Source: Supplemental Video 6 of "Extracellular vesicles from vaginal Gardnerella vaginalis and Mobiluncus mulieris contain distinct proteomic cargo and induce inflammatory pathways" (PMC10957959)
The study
The authors isolate extracellular vesicles (bEVs) from cultures of three vaginal bacteria, Lactobacillus crispatus, Gardnerella vaginalis and Mobiluncus mulieris, analyse their proteins, and test how human cervical and vaginal epithelial cells and immune cells respond to them.

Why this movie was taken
It is one of a live-imaging set pairing each bEV type, or a control preparation from bacteria-free NYC culture medium, with each epithelial cell line. Here G. vaginalis (ATCC 14018) bEVs are added to human vaginal epithelial cells (VK2/E6E7) on a gelatin-coated glass-bottom dish. Green: cells stained with a Cytopainter live-cell dye before the bEVs were added. Red: bEVs labelled with rhodamine B isothiocyanate, 10^9 per dish of 2 x 10^5 plated cells; dye released from a vesicle can also give red signal. Single panel, Zeiss 880 confocal, one image per minute for 30 min, covering 30 min to 1 h after bEV addition. No clock or scale bar is printed; scale not given.

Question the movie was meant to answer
Where is the red bEV signal relative to the green cells during this period, and does it change over time?

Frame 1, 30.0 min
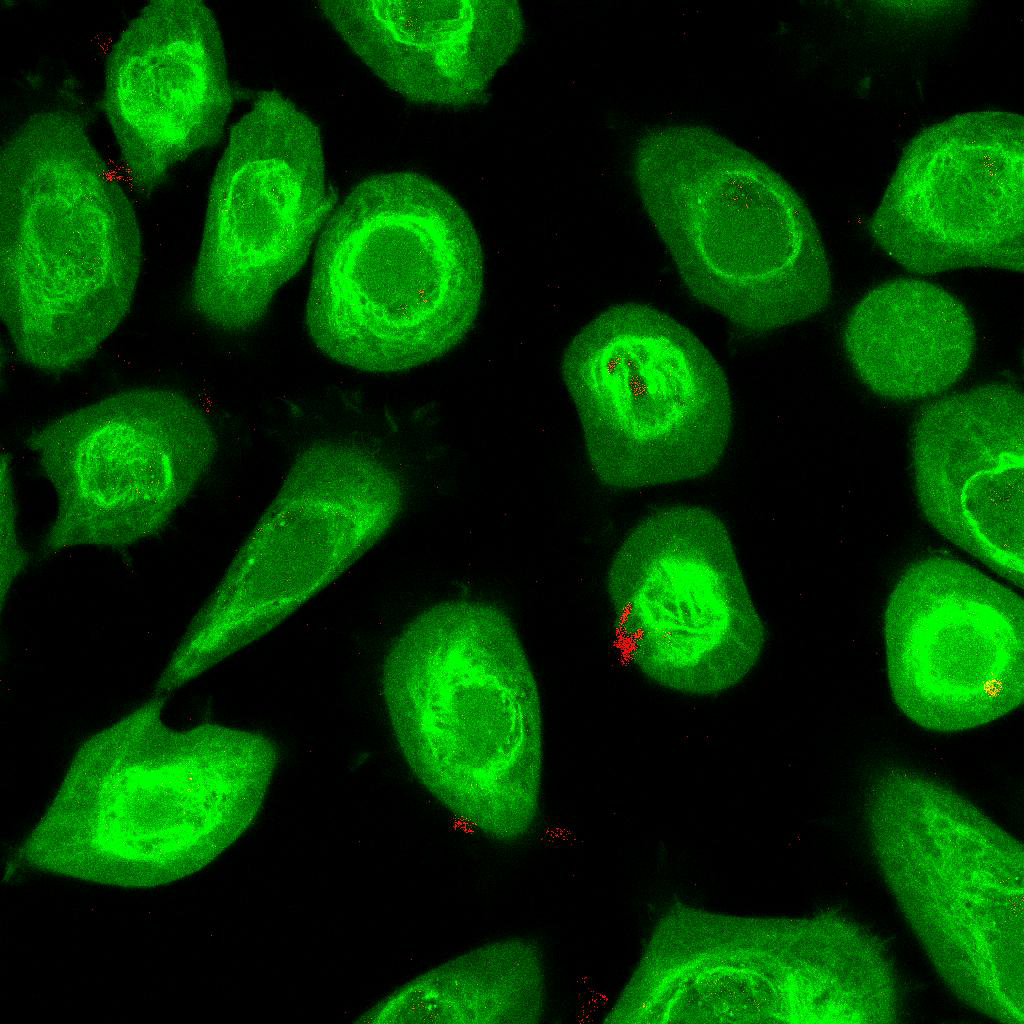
Human vaginal epithelial cells form the barrier that meets vesicles shed by vaginal bacteria. *G. vaginalis* releases membrane-bound bEVs carrying proteins and other cargo; in other epithelia such vesicles can bind the surface, enter by endocytosis or fuse with host membrane, bringing cargo to cells the bacteria never touch. This experiment asks how far the rhodamine-labelled bEVs get between 30 and 60 min.

The VK2 cells are sparsely plated, so much of their margin is exposed rather than sealed against neighbours. Most are spread, with a few thin protrusions, and Cytopainter fills the cytoplasm and concentrates in a fibrous or membranous network around a dimmer nucleus. One smooth, round cell lacks that network; it may be poorly attached or dividing.

By now some bEV signal is already associated with cells, but unevenly. The largest cluster sits at one cell's edge and smaller ones lie beside other margins or between cells, while a few patches fall within cell outlines, including a compact one near a nucleus. Single bEVs are below optical resolution, so these patches are probably aggregates or vesicles gathered in compartments. One optical plane cannot separate internalised vesicles from those on the surface, and freed dye could contribute. Most cells carry little signal, so association is patchy at this stage.

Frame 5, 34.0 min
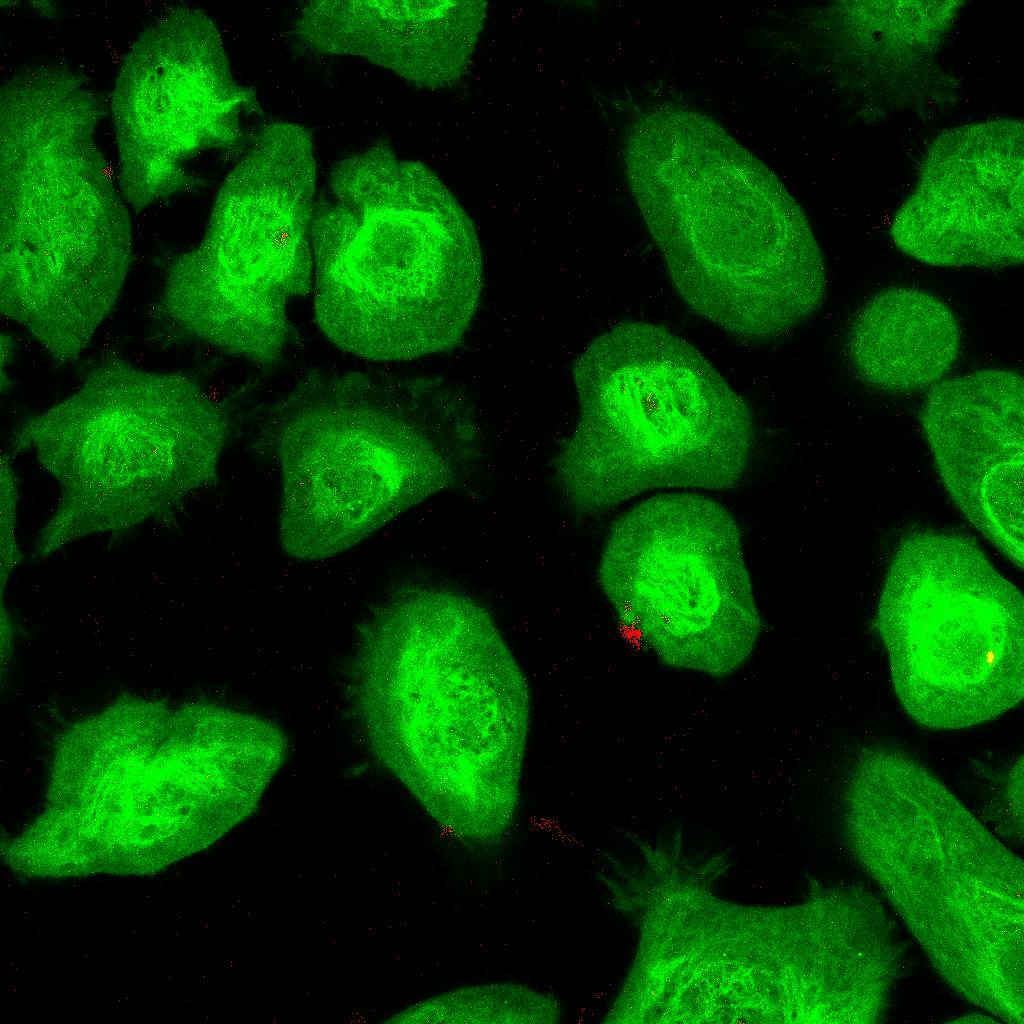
The VK2 cells are migrating, and most of the bEV clusters stay with them or between them rather than spreading through the cytoplasm. One elongated cell keeps a thin tail against its neighbour until about 31 min, then lets go and pulls it in over the next three minutes, while a ruffled lamellipodium spreads at its opposite end. Adhesion disassembly and actomyosin contraction probably drive this. Crawling is expected of sparse epithelial cells on gelatin, so it cannot be credited to the bEVs.

The largest cluster remains at the same cell's margin but loses about half its signal, mostly from two arms that lay over the cell edge at 30–32 min, and the one near a nucleus tightens into a bright spot, perhaps as vesicles gather in a compartment. In an upper-left cell, a patch not seen at 30 min brightens beside the nucleus by 34 min without moving. Focus probably drifted toward the dish: nuclear outlines fade, basal fringes appear on many cells and the round cell's cross-section shrinks. Some patches may therefore have left the plane and others entered it, so neither these changes nor the new scattered specks, also present off cells, are evidence of uptake.

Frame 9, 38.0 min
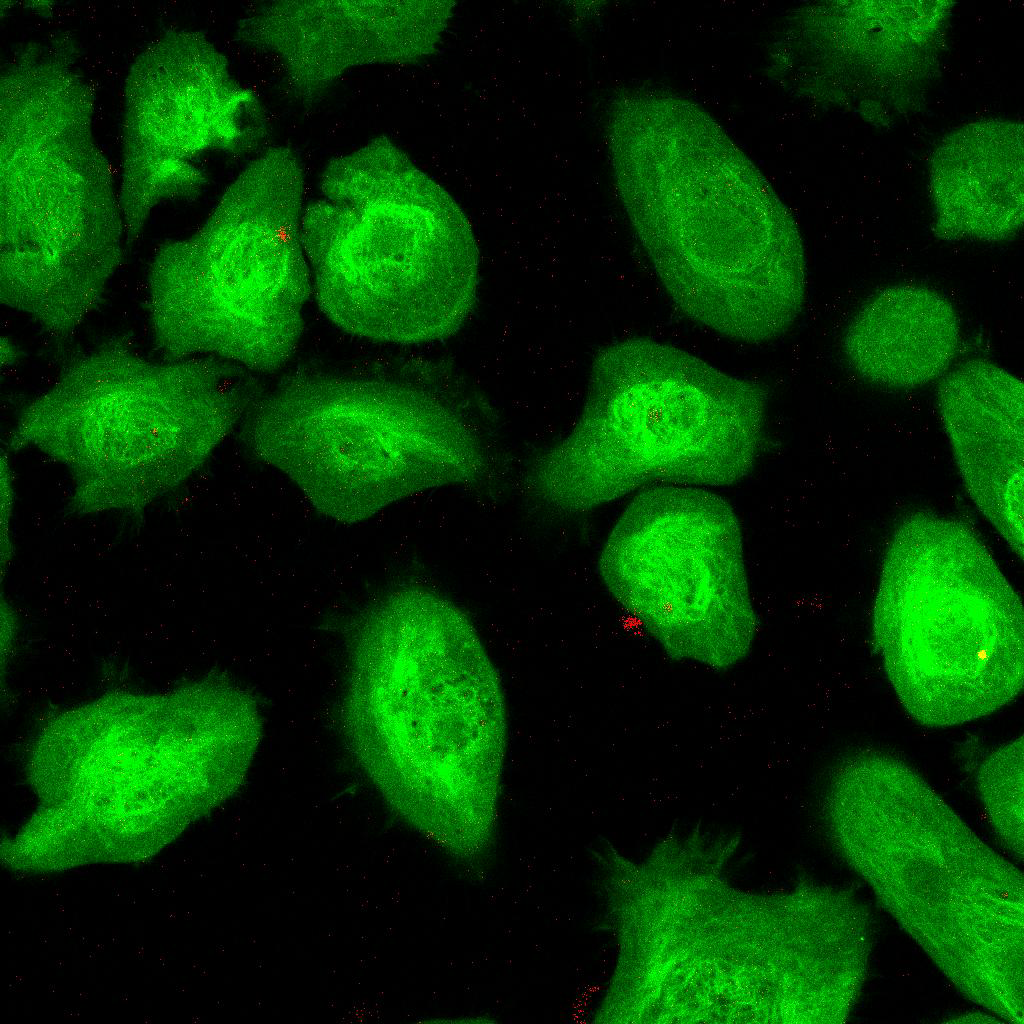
A VK2 cell folds its margin around one bEV patch while signal elsewhere dims, so the apparent gain is local. Where two cells converge, a patch that lay outside one cell's tip at 34 min sits in a notch of the dim margin by 36–37 min and in a hollow that excludes Cytopainter, with cytoplasm around it, at 38. The cell has probably spread around the patch, perhaps beginning to engulf it, but an open fold would look the same. A larger hollow near the nucleus of the cell beside the cluster-bearing one also holds signal and could be an internal compartment, but it has done so since 30 min and is not new uptake.

The neighbouring cell withdraws its rear corner and stretches sideways until its edge meets that tip, so ordinary crawling can bring cells onto bEVs.

Uptake is not general. The largest cluster stays at its cell's outer edge with only about a quarter of its 30 min signal by 37–38 min, and the juxtanuclear hollow dims over the same minutes, which suggests a shared focus change more than transport. The bright juxtanuclear spot persists. A free patch drifts toward a large cell's protrusions, then vanishes by 37 min; it may have left the focal plane, so capture is not shown.

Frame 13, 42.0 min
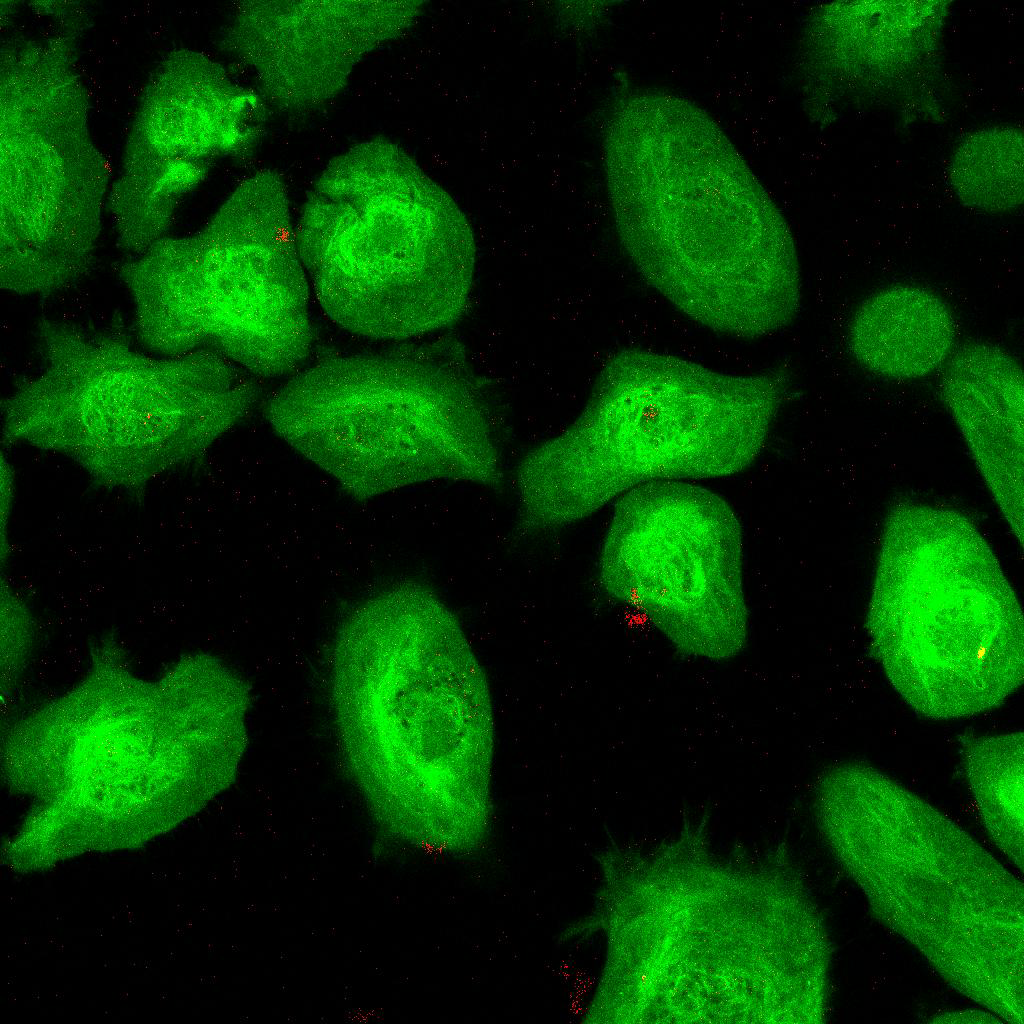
The bEV signal beside VK2 nuclei comes back into view rather than clearly accumulating, and most clusters still sit at cell edges. In the cell beside the cluster-bearing one, which stretches at both ends, a juxtanuclear hollow dims at 38–40 min and is about twice as bright by 42. The largest cluster brightens over the same minutes and again shows a strand over its cell's edge, where an arm lay at 30–32 min. In the oval cell, specks lie among small hollows on one side of a nucleus that is also becoming clearer. Shared timing across cells points to focus shifting back more than to uptake, though the hollow remains the stronger case for internalised material.

Other patches stay put while cells move. One upper-left cell shifts its body, but its patch barely moves and ends closer to the margin, suggesting attachment to the dish or something else outside the cell.

The patch I described as perhaps being engulfed between two cells fades by 41–42 min, leaving a dark hollow; it may have left the focal plane, so engulfment remains unproven.

A right-hand cell withdraws its corners and loses its visible network between 38 and 42 min, leaving a smooth, round profile. It may be rounding up or letting go of the dish.

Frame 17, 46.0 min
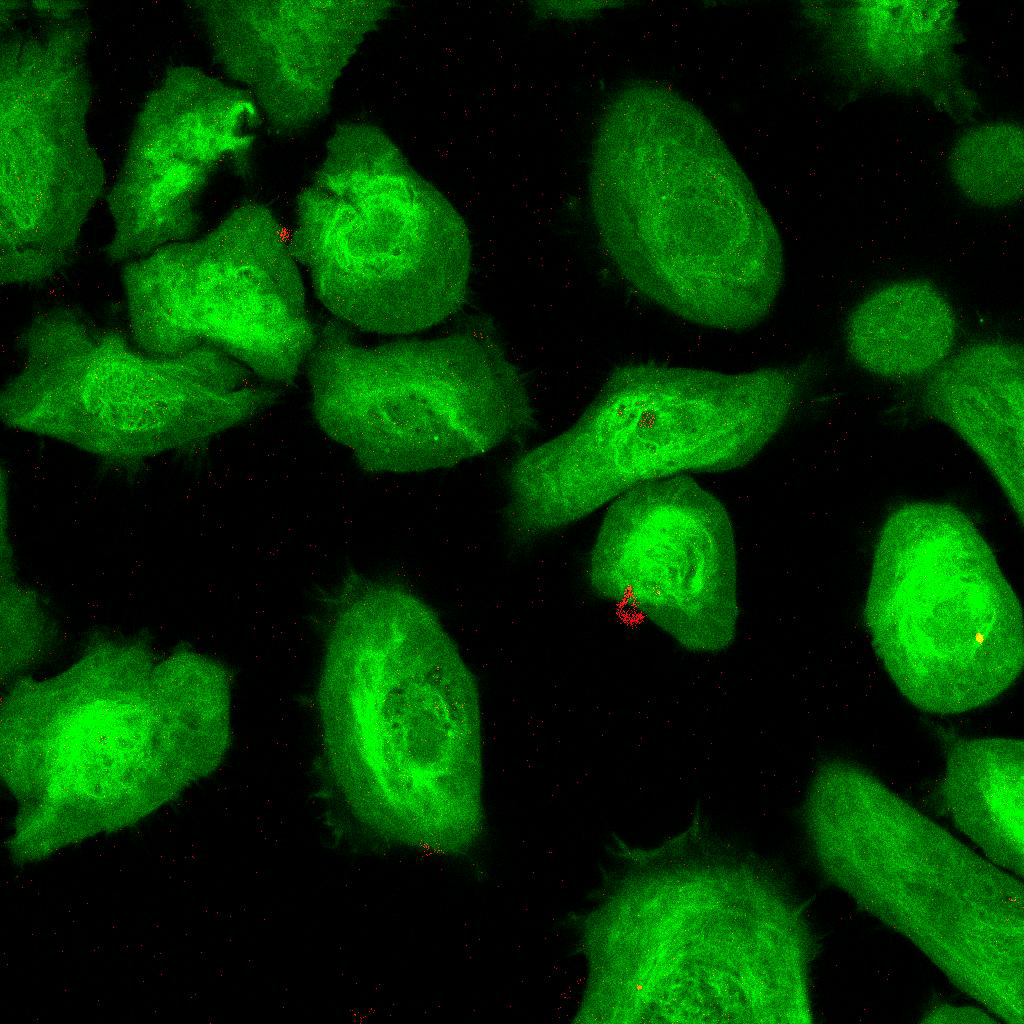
The VK2 cells keep crawling, and their movement now separates bEV clusters attached to them from those held outside. The upper-left cell slides past its patch, which hardly moves and now lies at that cell's margin against a rounded neighbour. The patch was therefore probably stuck to the gelatin or to the neighbour's edge, not internalised. The largest cluster instead shifts slightly with its cell and keeps its strand across the margin, as expected for bEVs bound to that cell, though not necessarily taken up; its steady brightening probably owes much to focus.

The patch that a cell wrapped near its tip reappears at 43–44 min at the outer end of its hollow, now a narrow cleft pointing toward the tip. An unsealed fold fits this better than engulfment.

The case for internalisation persists in the elongated cell beside the cluster-bearing one, whose juxtanuclear hollow retains signal. The bright juxtanuclear spot moves a short way along its nucleus, perhaps by endosome transport. Specks beside another nucleus gather at 43–45 min but fade by 46, so they show no lasting accumulation. That same cell detaches its tapered tail, mostly between 43 and 44 min, and spreads a fringed lamella opposite.

Signal beside the large lower cell also drops out by 46 min, through defocus or dispersal; uptake is not shown.

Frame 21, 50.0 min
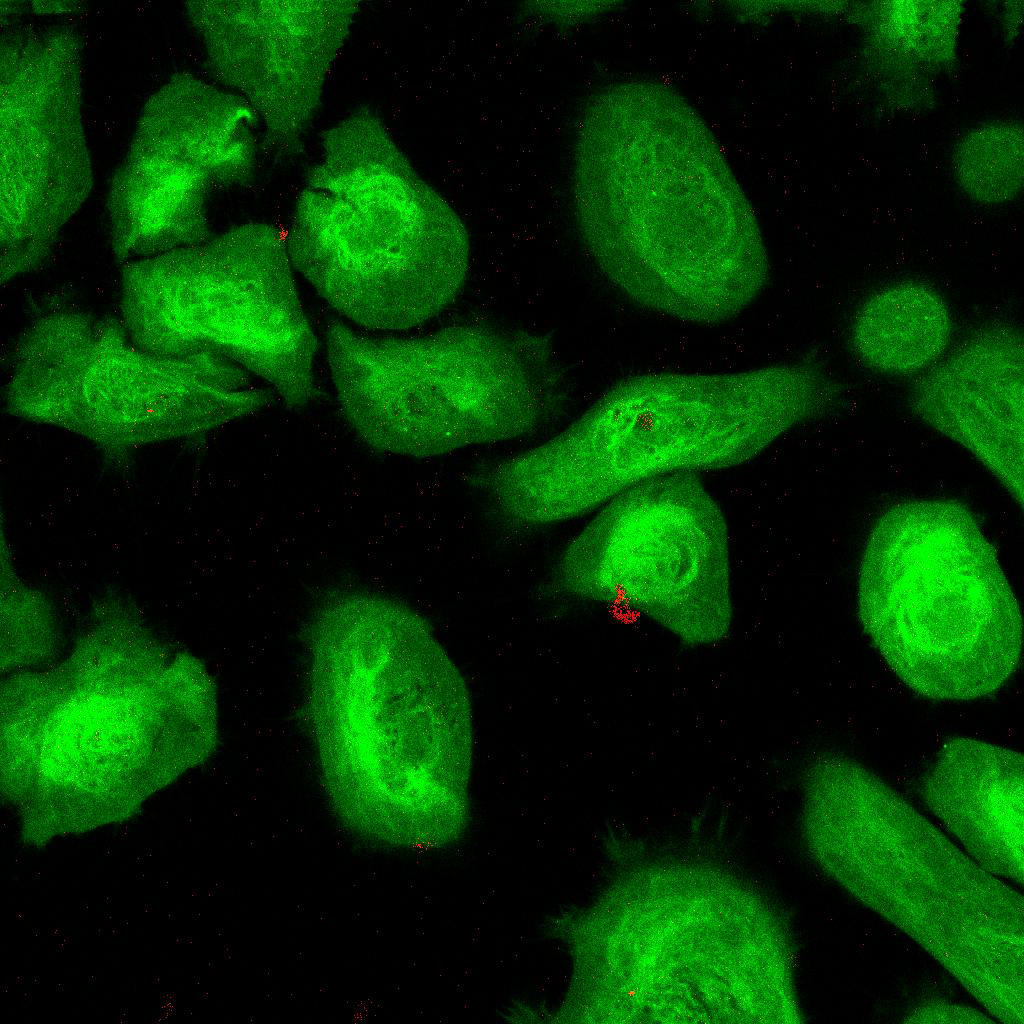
The VK2 cells keep a few bEV deposits as they crawl, but retention isn't uniform. The bright juxtanuclear spot persists through 48 min and all but disappears at 49 and 50. Its compartment could have moved out of the optical plane, or its contents dispersed. Cytoplasmic rhodamine does not rise with the loss, so cargo release isn't shown.

The elongated cell extends at both ends while its juxtanuclear hollow keeps its signal, still the strongest case for internalisation. A small spot in the large lower cell also shifts with that cell, though it could be on the surface or inside.

The cell bearing the largest cluster spreads a thin lamella beside it, mainly at 49–50 min. The cluster shifts slightly with the cell and keeps its strand, but about half stays outside the margin: firm binding without evident bulk uptake.

The cleft around the patch that a cell wrapped near its tip opens to the outside by 49 min, with a few specks still in it. That cell had apparently folded around the vesicles without sealing them in.

The upper-left cell pulls back further, leaving a sharp corner at its nearly fixed patch, which may tether it.

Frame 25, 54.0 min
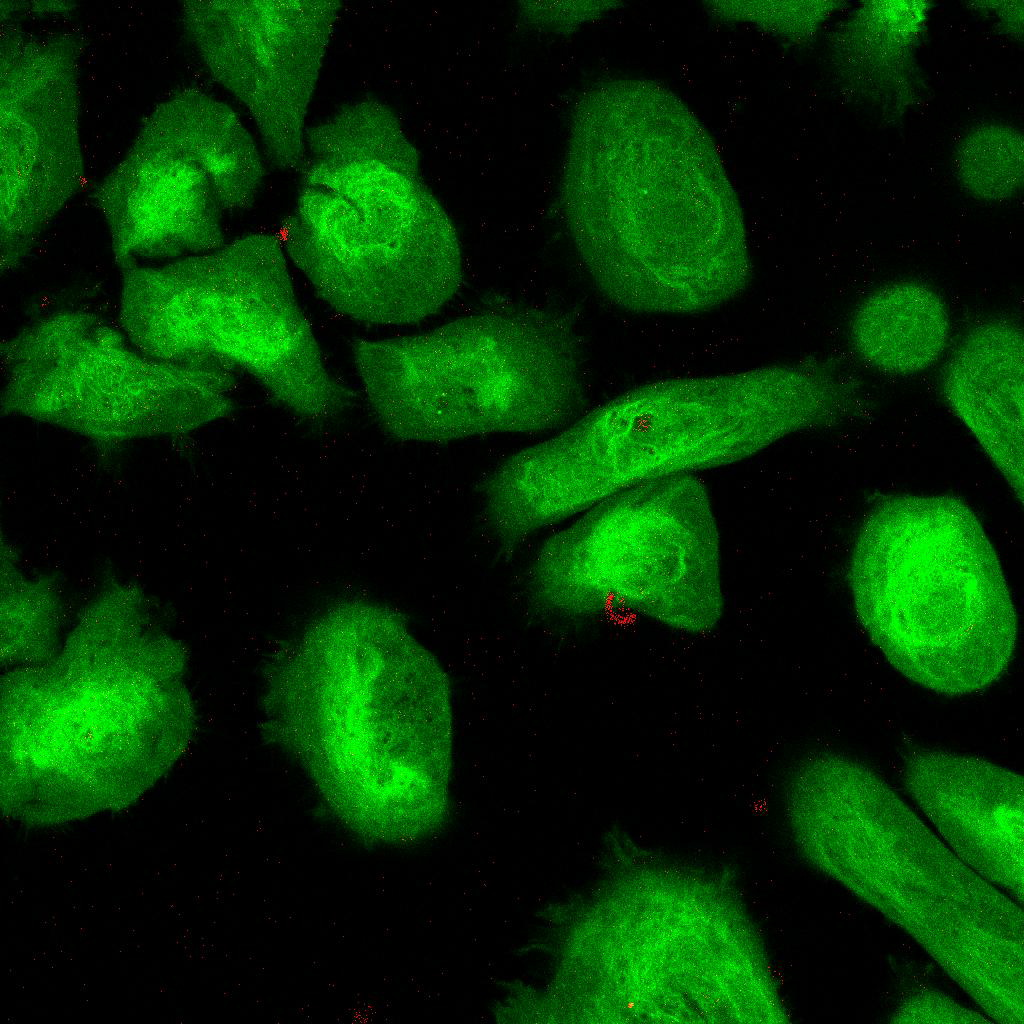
The VK2 cells keep bEV signal in a few stable places as they crawl, still with no obvious cytoplasmic spread. The largest cluster opens from a dense patch into a crescent, while its cell spreads a lamella beside it, leaving it in a notch of the margin. The membrane may be rearranging the vesicles, or the optical plane may be cutting the aggregate at a different level; engulfment isn't shown. The patch once wrapped by a cell's tip lies in the open gap beside that cell by 52–53 min, so its enclosure was temporary.

The bright juxtanuclear spot returns at 51 min with about half its earlier signal, then weakens. Its loss at 49–50 was therefore probably a passage out of the plane, not dispersal.

The elongated cell keeps signal in its juxtanuclear hollow, and the spot in the large lower cell again shifts with it. Both suit durable association. The upper-left cell retracts around the nearly fixed patch but keeps a corner there, strengthening the tether idea.

Other signals are less lasting: a nuclear-region spot in a left-hand cell, present at 50–53 min, is gone at 54, while signal returns at an upper cell's edge and a new patch appears off cells. Nuclear outlines in the lower oval cell fade as its basal lamella sharpens, so focus may explain some losses. That cell advances leftward, and most of its hollows lack signal, so hollows alone don't indicate bEV uptake.

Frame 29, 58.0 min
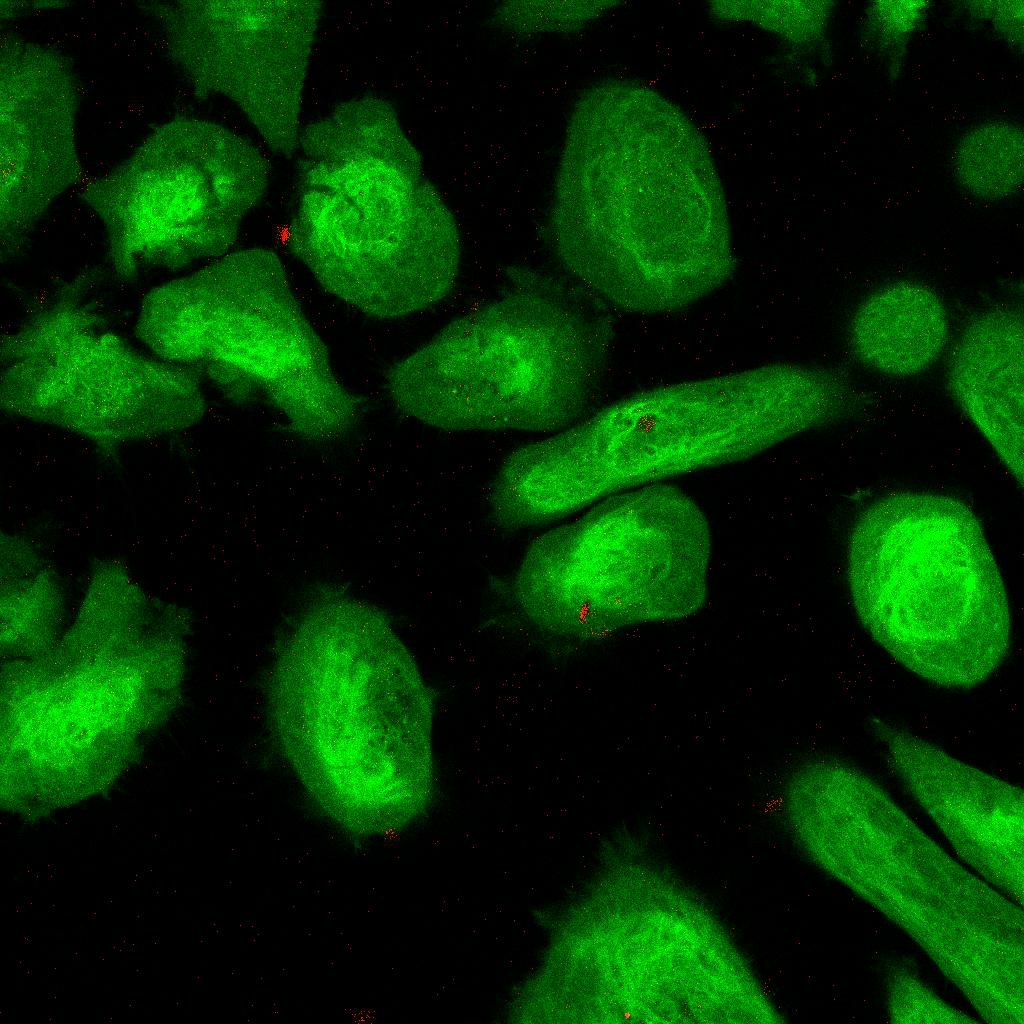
The VK2 cell bearing the largest bEV cluster now surrounds the brightest part that remains, but this is not a clear step toward uptake. The crescent persists at 55 min and its outer limb thins at 56; by 57–58 the strand that already crossed the cell's edge is all that stays bright, a compact streak surrounded by cytoplasm, and the cluster's total signal is less than half its 54 min level. Over the same minutes the cell shifts leftward and its marginal notch fills, so the margin advances around the strand. The cell is probably spreading over or around bound bEVs by actin-driven protrusion. The outer vesicles may have left the focal plane, detached or been covered; inward transfer is not shown. Faint specks remain at the margin.

The upper-left cell frees its corner at 55–56 min and draws away while the patch stays put beside the rounded neighbour. Any tether was temporary, and attachment to the gelatin or the neighbour fits.

Signal persists in the elongated cell's juxtanuclear hollow and the large lower cell's spot. Specks in a left-hand cell at 56–57 min are gone by 58, so they show no lasting accumulation, and still no diffuse cytoplasmic rise suggests widespread cargo release.

